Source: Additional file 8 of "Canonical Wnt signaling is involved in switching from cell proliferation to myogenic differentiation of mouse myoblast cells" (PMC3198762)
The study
The authors use C2C12 cells, a mouse myoblast line that can form muscle fibres in low serum, and overexpress different Wnt ligands or add small-molecule inhibitors to examine effects on proliferation, migration, differentiation and beta-catenin.

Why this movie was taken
It is one of four scratch-assay movies (eGFP control, Wnt4, Wnt5a, Wnt3a). Here the cells were transfected with a plasmid expressing HA-tagged Wnt3a. Two days later the monolayer, in a 35 mm dish, was scratched with a toothpick to remove a strip of cells. Single-panel greyscale phase contrast; no fluorescent marker, so transfected and untransfected cells cannot be told apart. Images were taken every 5 min for 16 h; the file has more frames than this implies, so time per video frame is unsure. No clock or scale bar is visible in the first and last frames; the scale is not given.

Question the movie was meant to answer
How do cells in a Wnt3a-transfected culture migrate and proliferate after a scratch, for comparison with the eGFP control?

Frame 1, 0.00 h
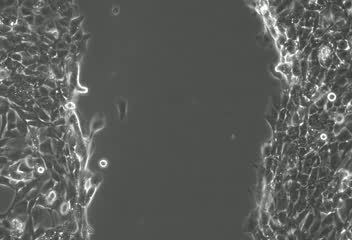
These C2C12 myoblasts are proliferating muscle precursors, and the toothpick has just turned a crowded sheet into two facing margins. In a confluent culture, contact with neighbours leaves each cell little room to spread. Losing neighbours on one side normally lets edge cells polarise, push out actin-driven lamellipodia, grip the dish through integrins and crawl into the space, while division can add cells behind them. Wnt3a is secreted, so untransfected cells may respond as well. In other work it stabilises beta-catenin, which drives TCF/LEF transcription and also links cadherins to actin, so it could alter proliferation, motility or cell-cell adhesion. The test is how the gap fills compared with the eGFP control.

At this point the gap is almost empty, and closure has barely begun. Much of the margin is phase-bright and thick, probably because cut cells have retracted or the sheet has rolled up. A few edge cells on the sparser side already extend thin, flat protrusions into the gap, suggesting early spreading. Behind them, cells are packed and polygonal on one side, looser and more elongated on the other. Scattered bright, round cells could be in mitosis, dying or detached; a single frame cannot distinguish these.

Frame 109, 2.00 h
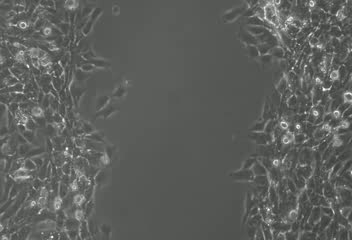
The margin cells have switched from recoil to spreading and crawling, but the gap is only about 8% narrower after 2 h. Most of that gain comes from the denser side; the sparser side advances mainly at its top. The thick, phase-bright rim thins over roughly the first 1.5 h, with some left at the top of the denser side, and flat cells emerge from beneath and beside it. This fits retracted or folded edge cells re-adhering, probably through Rac- and Arp2/3-driven lamellipodia and new integrin adhesions. By 2 h, many leading cells are elongated and point into the gap.

The advance is uneven. At the upper part of the denser side, several cells move out as a loose, connected group, while neighbouring stretches lag. On the sparser side, some cells stand clear of the sheet, including a small cluster around the cells that were already in the gap at the start. Myoblasts seem to keep only partial contact as they move.

Movement and spreading explain this early gain better than new divisions. Round, bright cells come and go within both sheets, but mitosis cannot be separated from death here. Whether Wnt3a alters the pace requires the eGFP control.

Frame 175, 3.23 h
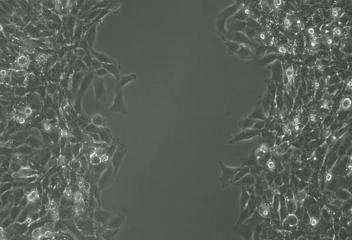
The margin cells are now advancing as loose, linked groups, and the gap narrows modestly from both sides. On the sparser side, the small cluster that stood clear at 2 h is reconnected: flat, elongated cells spread into the space behind it, while its front cell extends a process into the gap. This supports partial contact during movement, probably through transient cadherin junctions, though phase contrast cannot show them.

On the denser side, the remaining thick rim behind the upper group thins as that group spreads. Lower down, a pointed leading tip broadens into a fan, suggesting a switch to a wide, probably Rac-driven lamellipodium. The recessed stretch between these groups moves out only slightly, so the front stays scalloped.

Close pairs of round, bright cells appear within the dense sheet, compatible with division, but none is seen clearly splitting and respreading as daughters. Crawling and spreading still best explain the gain, and nothing here isolates a Wnt3a effect.

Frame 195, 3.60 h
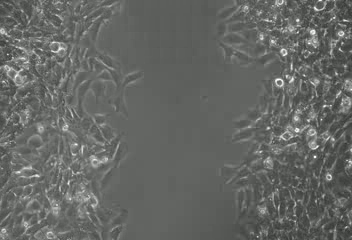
The edge barely advances over this short interval, while the sheets behind it give the best evidence so far of cell division. On the sparser side, well behind the margin, one myoblast rounds into a bright ring and then becomes a touching, two-lobed pair over the next few frames. That order and speed fit mitotic rounding, in which cortical actomyosin stiffens as adhesions are released, followed by cytokinesis. The daughters have not yet respread, so division is probable rather than proven. On the denser side, a smooth bright sphere appears by about 3.56 h just behind the recessed stretch of the edge, probably another cell entering mitosis. Other round cells and pairs could be dying or loosely attached.

At the front, the leading cell on the sparser side pushes its process slightly farther into the gap and keeps its link to the cells behind. The fan-shaped cell and upper group opposite nearly hold position, so protrusion is probably outpacing cell-body movement. Division this far back adds cells but cannot explain the edge's immediate gain, and it does not show that Wnt3a raises proliferation.

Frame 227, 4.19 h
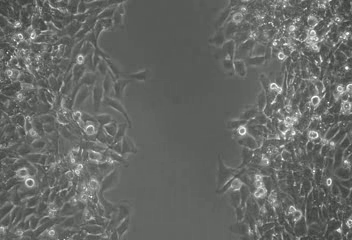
Cell division now reaches the denser front while the margins keep moving. Just behind the recessed stretch, the sphere present since about 3.56 h elongates at about 4.08 h and is a waisted, two-lobed body by 4.15-4.19 h, which fits anaphase and cleavage. In the middle stretch of the edge, one of the elongated cells pointing into the gap pulls in and becomes a bright sphere between about 3.9 and 4.1 h. Rounding that fast fits mitotic entry, with adhesions released and cortical actomyosin tightening, although detachment or death remains possible until it divides. If mitotic, the cell has paused its crawling while its flat neighbours hold the edge.

Behind the lower group, a touching round pair appears by 3.9 h and is more lobed by 4.19 h, compatible with division or blebbing. The pair noted on the sparser side at 3.60 h turns into an irregular bright clump by about 3.8 h and then fades; respreading daughters or a blebbing cell would both do this.

The fan-shaped cell widens, the upper group opposite spreads into broader polygons, and several sparser-side tips extend. The gap narrows by about 12%, mainly by crawling and spreading.

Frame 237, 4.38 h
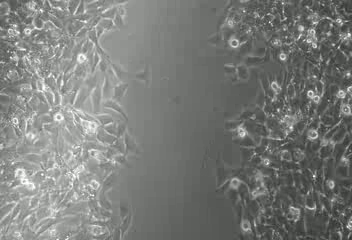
Cell division now outpaces migration as the clearest activity. Two round myoblasts well behind the margins, one in each sheet, pass from sphere to elongated or lobed cell to a close pair. This is the strongest evidence yet for mitosis rather than death. The shape changes fit anaphase elongation followed by cytokinesis, in which a RhoA-controlled actomyosin ring pinches the cell. On the denser side the daughters are two distinct spheres by 4.38 h; on the sparser side they still touch, and neither pair has respread. Behind the recessed stretch of the denser edge, the waisted cell begins to lose its bright outline, as daughters flattening again would.

Other cells are rounding up, probably entering mitosis: one inside the sparser sheet shrinks from a broad ring to a compact bright sphere, and another appears in the upper group opposite. The sphere at the front, seen at 4.19 h, becomes oval and then irregular, which fits early cleavage or blebbing.

The edges and the leading process barely advance in this short interval. Continued division shows that the culture is still proliferating, but not that Wnt3a has raised its rate.

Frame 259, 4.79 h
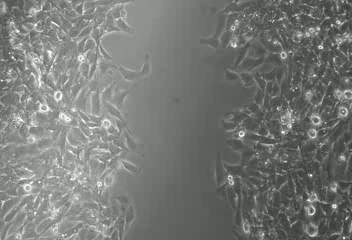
The myoblasts keep cycling, and one now completes its division: the compact sphere in the sparser sheet elongates and becomes a touching pair by 4.66 h, confirming mitosis. Two neighbours round up at about 4.58 h, and another sphere appears nearer the edge by 4.51 h; all three probably entered mitosis but have not split. If the clock is roughly right, these cells were already past G1 when scratched, so the wound probably did not recruit them into the cycle.

On the denser side, the separated daughters noted at 4.38 h lose their bright outlines, as respreading would produce. In the lower group, a rounded edge cell elongates and becomes two small, equal, touching lobes, probably cytokinesis. The cell in the middle stretch of the edge is two stacked lobes at about 4.5 h and then a single sphere about two-thirds as wide as before. That fits division with one daughter already flat, although shrinkage of a dying cell would look similar.

Migration continues locally. An upper denser-side cell pushes a forked process into the gap and a pointed cell extends opposite, while the earlier leading cell reshapes without advancing.

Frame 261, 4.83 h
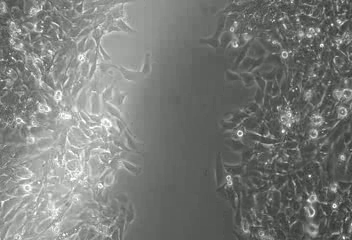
The three sparser-side myoblasts that had rounded up but not split by 4.79 h now seem to be entering anaphase and cytokinesis. The two neighbours change from single rings to elongated, waisted bodies, and the sphere nearer the edge becomes irregular and lobed. This strengthens the mitotic reading, with spindle elongation and an actomyosin ring probably driving the change, although none has formed two clear daughters and blebbing remains possible. Beside them, the recently divided pair stays bright and touching, so its daughters have not yet respread, and another bright ring appears farther from the edge.

On the denser side, one smooth sphere becomes ragged, which fits division or blebbing. The middle-stretch sphere is still single, and the lower pair stays together.

The margins and leading processes hold still. The sparser sheet's brightening is uneven illumination, not thickening. Cells elsewhere shift no more across this step than across its neighbours, so several divisions have reached the same stage within one ordinary imaging interval.

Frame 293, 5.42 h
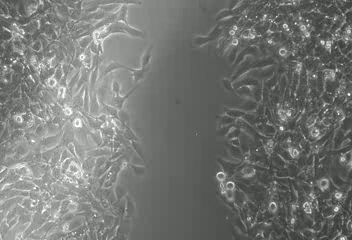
Mitosis has now reached the lower margin of the denser side, where division and crawling compete in the same cells. A slender edge myoblast loses its extended shape between 5.12 and 5.22 h as two large, bright spheres appear there, probably because edge cells released their adhesions and rounded for mitosis. The smaller lobes seen earlier stretch out just before this, as respreading daughters would, and remnants stay beside the spheres, which are therefore not clearly their product.

Inside the sparser sheet, a broad, flat cell becomes a ring and then a compact sphere between about 5.05 and 5.16 h, a clear case of probable mitotic entry; it has not split. The lobed cell nearer that edge flattens, and one of the two waisted neighbours fades, as respreading daughters would. The small middle-stretch sphere opposite flattens at about 5.05 h, as a late-respreading daughter would.

Migration continues: the upper processes on both sides lengthen, and a sparser-side edge cell sends a thin process toward the leading cell, perhaps making contact. The gap narrows by about a further tenth, with no pause while edge cells divide.

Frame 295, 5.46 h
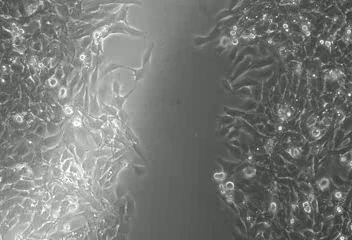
The rounded myoblast at the lower margin of the denser side now appears to divide, which supports the mitotic reading of the spheres seen there at 5.42 h. It changes from a single sphere into a waisted, two-lobed body lying roughly across the edge, as expected when the spindle elongates and an actomyosin ring starts to cleave the cell. If cleavage completes, one daughter would be placed toward the open space. Its neighbour stays a single sphere, so the two cells are not in step.

Farther up that side, a cell just behind the edge has become a broad ring, probably starting to round for mitosis. Deeper in, two formerly bright round cells turn flat and ragged, compatible with respreading after division, though no daughters can be traced. The compact sphere in the sparser sheet becomes irregular without clearly splitting.

The margins barely advance. On the sparser side, the upper process and the leading cell's tip come close together, but contact is uncertain.

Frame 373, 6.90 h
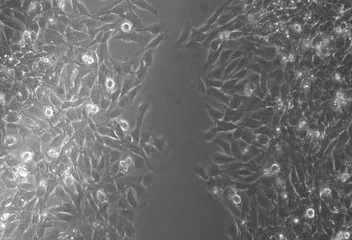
The myoblasts now close the gap mainly by sustained crawling, and the edges advance most where cells lead in linked groups. Near the top, the leading groups come within about a cell's length of meeting. On the sparser side, the upper process and leading cell's tip now appear joined, while neighbours spread into the cell-free windows behind them, filling the lower one and shrinking the upper. Protrusion probably builds a scaffold first, then followers use it; the junctions themselves are unseen. Most of the denser margin creeps forward steadily, but its lowest stretch stays recessed.

The dividing cell at the lower denser margin becomes two separate small spheres by about 5.5 h and these flatten by about 5.8 h, a convincing division at the edge itself, with one daughter placed toward the open space. Its neighbour becomes lobed at about 5.55 h, but a cluster of round lobes stays there until about 6.3 h, so its outcome is less certain.

Division continues on the sparser side: a sphere at 6.66 h is a touching pair by 6.90 h, and fresh spheres appear close behind the edge. Without the eGFP control, neither the closure nor the proliferation can be credited to Wnt3a.

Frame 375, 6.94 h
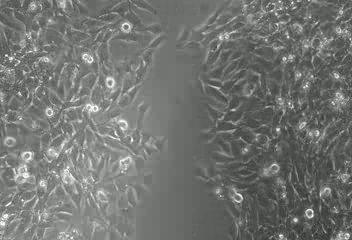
Cell division, not migration, changes most over this step. Inside the sparser sheet, a blurred, lobed myoblast behind the edge resolves into two small, equal, touching spheres. That symmetry fits a cell finishing cytokinesis, with the actomyosin ring probably having narrowed to a thin bridge, better than the irregular blebs of a dying cell. The neighbouring pair seen at 6.90 h stays rounded and touching, so its daughters have not yet re-formed adhesions and respread.

Deeper in that sheet, a compact bright clump loosens into small bright bodies beside flatter, rounded cells. Respreading after division could explain this, but so could loosely attached or dying cells shifting. On the denser side, the sphere near the lower margin becomes a broader oval, perhaps starting to elongate, without cleaving.

The margins hold position; their softer outlines reflect image compression, not withdrawn lamellipodia. The new daughters lie too far back to have moved the edge yet.

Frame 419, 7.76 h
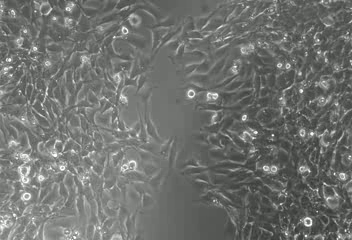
The myoblasts from the two margins now meet, turning the upper gap into a pocket open only below. Near the top, leading processes touch by about 7.2 h and remain together as neighbours fill in around them, so the contact holds rather than triggering retraction. Cadherin junctions probably stabilise it, though they are unseen. Farther down, the sparser-side leading group and an opposing bundle of elongated cells come close to a second bridge, while the lowest denser stretch stays recessed.

Division now feeds cells back into the sheet. On the sparser side, a touching pair lengthens, loosens and fades by about 7.5 h, as daughters rebuild adhesions. A sphere beside it becomes two-lobed by 7.24 h, but a small round body is still there at about 7.65 h, so perhaps only one daughter has flattened. At the denser edge, two cells round up at about 7.4 and 7.55 h; the first becomes a pair by about 7.7 h, while its neighbour at the very front remains a sphere.

The lower denser-side oval flattened without a visible pair, weakening my suggestion that it was elongating to divide.

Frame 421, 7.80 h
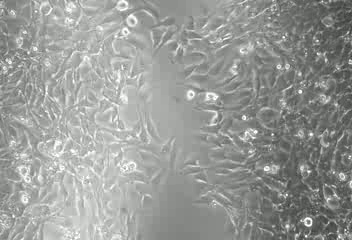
Mitotic rounding and division change more than migration in this step. On the sparser side near the upper bridge, a myoblast that was a broad, diffuse ring at 7.76 h has contracted into a compact bright one, and a second bright round cell appears just above it. Both probably are entering mitosis, releasing adhesions while cortical actomyosin stiffens them, though neither has split. The bridge beside them holds, so the surrounding flat cells keep the two sheets connected.

At the denser edge, the new pair stays together but becomes less regular, compatible with late cytokinesis or early respreading; its neighbour at the front is still a single sphere. Deeper in that sheet, one member of a round pair loses its sharp outline while the other stays bright, perhaps daughters respreading out of step.

The margins hold position, and the second bridge remains incomplete. The sparser sheet's brightening is an illumination shift, not thickening. Cells shift more across this change than across neighbouring steps, so somewhat more time may have passed than labelled.

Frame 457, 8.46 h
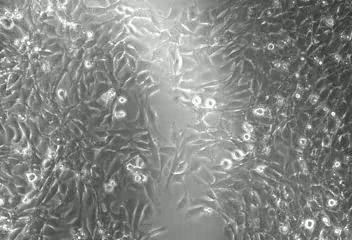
The myoblasts now narrow the remaining gap by bridging, while many cells behind the front divide. Elongated cells from both margins interleave at the second bridge, leaving at most thin slits there, and followers fill the upper pocket from its top. What was a channel is now a small, nearly enclosed window, with open space below where the lowest denser stretch still lags, though its cells begin to protrude.

On the sparser side, three myoblasts show mitosis in sequence: broad or teardrop-shaped cells round up by 8.13-8.24 h, then become lobed or paired by 8.35-8.46 h. The compact cell near the upper bridge follows the same course and flattens, supporting my mitotic reading.

At the denser margin, the front sphere elongates into a pair by about 7.91 h, then flattens, probably returning daughters to the edge. Of the two spheres behind it, the smaller is what remains of the earlier pair after the rest flattened at about 7.95 h; the larger rounds up beside it only at about 8.1 h. Division therefore probably supplies cells locally, but crawling makes the bridges.

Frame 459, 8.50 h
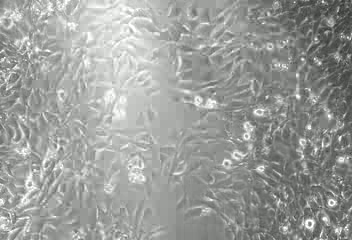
The myoblasts make no resolvable progress in closing the gap over this short step. The window below the upper bridge keeps its place between the two sheets, and the lowest stretch still opens onto bare dish. Much of the sparser sheet and the bridges lose detail to a brightness shift and compression, so the apparent loss of thin processes there is not evidence of retraction, nor can I tell whether the slits at the second bridge have sealed.

The denser margin stays clearer. Of the two rounded cells at the window's edge, the one farther from the gap changes from a smooth ring to an irregular, lobed body, while its neighbour remains a single ring. This could be early cleavage, with spindle elongation and an actomyosin ring reshaping the cell, but blebbing or blurring remains possible until two daughters appear. Deeper round cells mostly hold their shape, so no division can be confirmed here.

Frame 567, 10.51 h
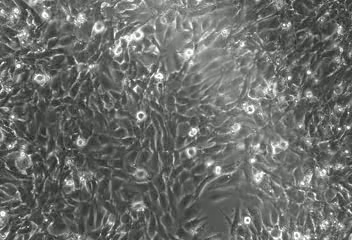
The myoblasts have nearly finished closing the wound, turning two crawling edges into one sheet. The second bridge and the window above it fill by about 9.5 h, and only a small bare patch remains at the bottom, beside the lagging denser stretch. That patch shrinks quickly until about 9.84 h, then slowly. Cells curve around it with pointed processes facing inward, which fits individual crawling better than a smooth contractile ring, though actin is unseen.

Along the middle of the former gap, elongated cells now lie in files roughly parallel to the wound. Having met opposing cells, they probably turned along the seam through contact guidance and lost their free-edge polarity. This is alignment, not evidence of fusion into myotubes.

Division takes place within the new seam. Near its top, a sphere at 8.7 h elongates by 8.95 h, is a clear pair by 9.3 h and fades by about 9.45 h, and a neighbour follows at 9.3 h. Near the lower sparser edge, a sphere at 9.17 h becomes two small lobes by 9.50 h while a second cell rounds up beside it; the unequal bodies seen at 9.84 h are probably not sisters. Proliferation persists as space fills; a Wnt3a effect still needs the eGFP control.

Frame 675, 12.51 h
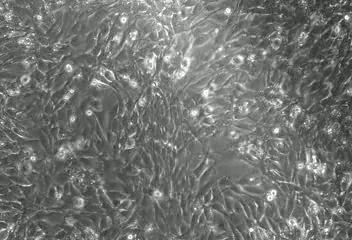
The myoblasts finish covering the original wound, but the sheet does not stay evenly filled. Pointed cells crawl into the last patch and close it between about 11.2 and 11.5 h. Just above, a smooth, cell-poor area opens beside the seam from about 10.7 h, while the patch is still closing, with an arch of elongated cells between the two; it persists and is largest near the end of this interval. A smaller thin area appears across the seam. Cells sweeping into the old patch, or pulling on neighbours through myosin tension, probably thinned the sheet here; very flat cells may still cover it. Closure is therefore ongoing rearrangement, without the tight seal of an epithelium.

Elongated cells keep their files along the seam, supporting contact guidance; fusion is not evident.

In the lower sheet across the seam from the new area, a sphere elongates by 11.84 h and then flattens, probably a division. Beside the new area, large rounded cells instead become many-lobed and bubbly, more like blebbing or death. Some round cells therefore do not divide normally, and counting them would overstate proliferation.

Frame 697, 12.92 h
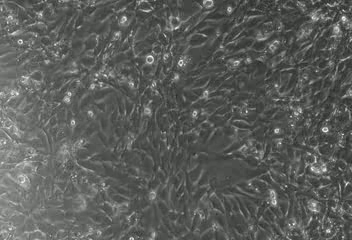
The healed sheet keeps rearranging rather than filling evenly. The cell-poor area beside the seam persists, now tapering to a point away from it between elongated cells, which suggests cells pulling along their long axes and not yet crowding back in. Whether it has widened is unclear, because the illumination drops there by 12.84 h and makes its outline look different.

Division probably continues. Near the upper seam, an irregular bright myoblast contracts into a smooth ring by about 12.79 h, and far beyond the thin area a compact sphere appears by about 12.64 h; both fit mitotic rounding, but neither has split. The lobed pair below the thin area stretches into a stacked row without respreading, so clean cytokinesis is doubtful.

Other cells seem to be dying. A bright body beside the ringed cell shrinks to small lobes with granules, and the bubbly cluster beyond the thin area becomes smaller. Across the seam, a bright clump curls, then fades beside persistent granules, perhaps debris or a stressed cell flattening.

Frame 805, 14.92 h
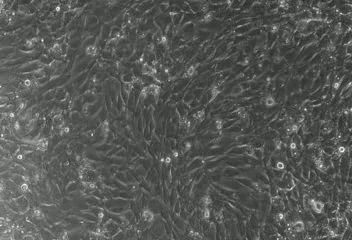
The myoblasts now repopulate the cell-poor area beside the seam. It has lost about half its extent by 13.2 h, long, narrow cells are crossing it by about 13.6 h, and by 14.92 h most of it is filled with cells fanning outward, roughly perpendicular to the seam. They probably crawl in along their long axes and align with neighbours by contact guidance, while the seam cells keep their own lengthwise files. The thinning was therefore temporary; separate cell outlines give no evidence of fusion.

Division continues: above this area, a sphere at 13.25 h is two-lobed at 13.59 h and flat by 13.92 h. The ringed cell near the upper seam instead vanishes at about 13.6 h from one image to the next, after staying a single sphere throughout; so abrupt a loss fits detachment better than cleavage and respreading.

Not every sphere divides. One far from the seam stays round from 13.59 to 14.92 h, perhaps arrested, dying or loosely attached. The bubbly cluster breaks into granular lobes, favouring death, but the stacked row loses its bright outline by 13.25 h, so respreading is again possible.

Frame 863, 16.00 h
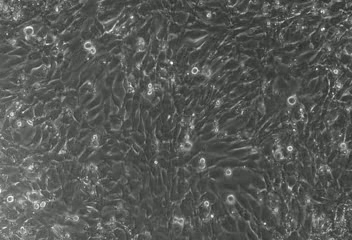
The healed sheet ends the movie still rearranging and dividing. The area beside the seam stays largely repopulated. Small bare-looking spots open between its long cells from about 15.1 h, are widest near 15.4 h at about a third of the earlier thin area, and partly refill; spots of similar size come and go elsewhere, so this is not clearly a second thinning. Cells round up in or beside the area from about 15.1 h, and one more at its lower edge by 16.00 h. Withdrawal of long cell bodies for mitosis probably exposes the spots, although tension from neighbours could too, and very flat cells may still cover them.

One of these cells becomes a sphere by 15.46 h, lobed by 15.81 h and a stacked pair by 16.00 h, a convincing division. Farther from the seam, a sphere forms a pair by 15.11 h and flattens by 15.65 h. By contrast, another loosens into a granular clump, favouring death, and a small ring nearby stays round throughout.

Seam cells keep their lengthwise files, without evident fusion. Closure came from crawling, with division adding cells; Wnt3a's contribution cannot be read from this movie without the eGFP control.

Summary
The C2C12 sheet heals by losing contact on one side, spreading and crawling into the free space, then re-forming contacts; division adds cells behind and at the front. After the scratch (0 h), the thick cut margins re-spread over about 1.5-2 h while the gap narrows by only about 8%; elongated cells then lead loose, linked groups forward at a nearly steady pace. About two thirds of the gap remains at 4.4 h, half at about 6 h and a third at 6.9 h, with both sides contributing. Leading processes meet near the top at about 7.2 h, bridges form, and followers fill the windows between them. The last patch closes at about 11.2-11.5 h. Division runs throughout: convincing sequences of rounding, elongation and paired daughters appear by 4.2-4.8 h, at the margin by 5.5 h, inside the new seam at about 9 h, and still at 15.5-16 h. The healed sheet keeps rearranging, as cells align along the seam while a thin area beside it opens from about 10.7 h and refills by 14.9 h, with only small bare-looking spots later. Fusion is not evident. All times depend on an uncertain clock: the file holds about 288 distinct images, which at 5 min each would span 24 h rather than 16 h.

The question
This movie shows clearly that cells in this culture migrate from both sides as loose groups and close the wound: compare 0, 4.38, 6.90 and 8.50 h, then the fully covered sheet at 16.00 h. It also shows continuing proliferation, best seen at 4.1-4.8, 5.42-5.8, 8.7-9.45 and 15.46-16.00 h. Crawling and spreading explain most of the edge movement; division probably helps fill the space, but its share was not measured. Beside the authors' eGFP control, this gap is half closed earlier (about 6 against 8.2 h), but it also starts narrower (45% against 58% of the field width). Between 2 and 8 h both gaps narrow at nearly the same pace, about 5% of the field width per hour; the Wnt5a movie is slightly faster and the Wnt4 movie slower. The clearest difference is the start: the control gap widens slightly over 2 h while this one already narrows, which could reflect Wnt3a or simply how each edge was cut. These single fields, assumed to share one scale and image interval, therefore give no evidence that Wnt3a speeds sustained migration. Proliferation was not compared. Replicates, matched scratches, a scale, reliable timing and identified transfected cells are needed.

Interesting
1. The myoblasts close the gap by bridging, then filling the enclosed windows (7.2-10.5 h). The eGFP control also bridges and then fills windows, so this does not require Wnt3a. Early bridges may guide followers and depend on cadherin contacts; C2C12 cells have N- and M-cadherin (PMC4728358). I am confident of the pattern, not the mechanism. Live N-cadherin and actin imaging, with cadherin blocking, would test it.

2. Cells beside the seam stay dynamic around closure: a cell-poor area opens from about 10.7 h, before the last patch has closed, is largest near 12.5-12.9 h and fills by 14.9 h. The control also leaves smooth, thin areas after its sides join. Tension along aligned cells, or cells drawn toward the closing patch, may thin the sheet. The change is clear, but very flat cells may cover the area and the cause is a guess. Membrane labelling, traction microscopy, and separate myosin and mitosis inhibition would help.

3. Some edge cells round, divide and flatten again at the front, one as two separate bodies by 5.5 h that flatten within about 0.3 h, so division may pause individual leaders yet restock the margin. The gap keeps narrowing meanwhile. I am fairly sure of the divisions, less of the daughters' later paths; some round cells probably died. H2B-labelled nuclei, a death dye and lineage tracking could measure pauses and daughters' migration.

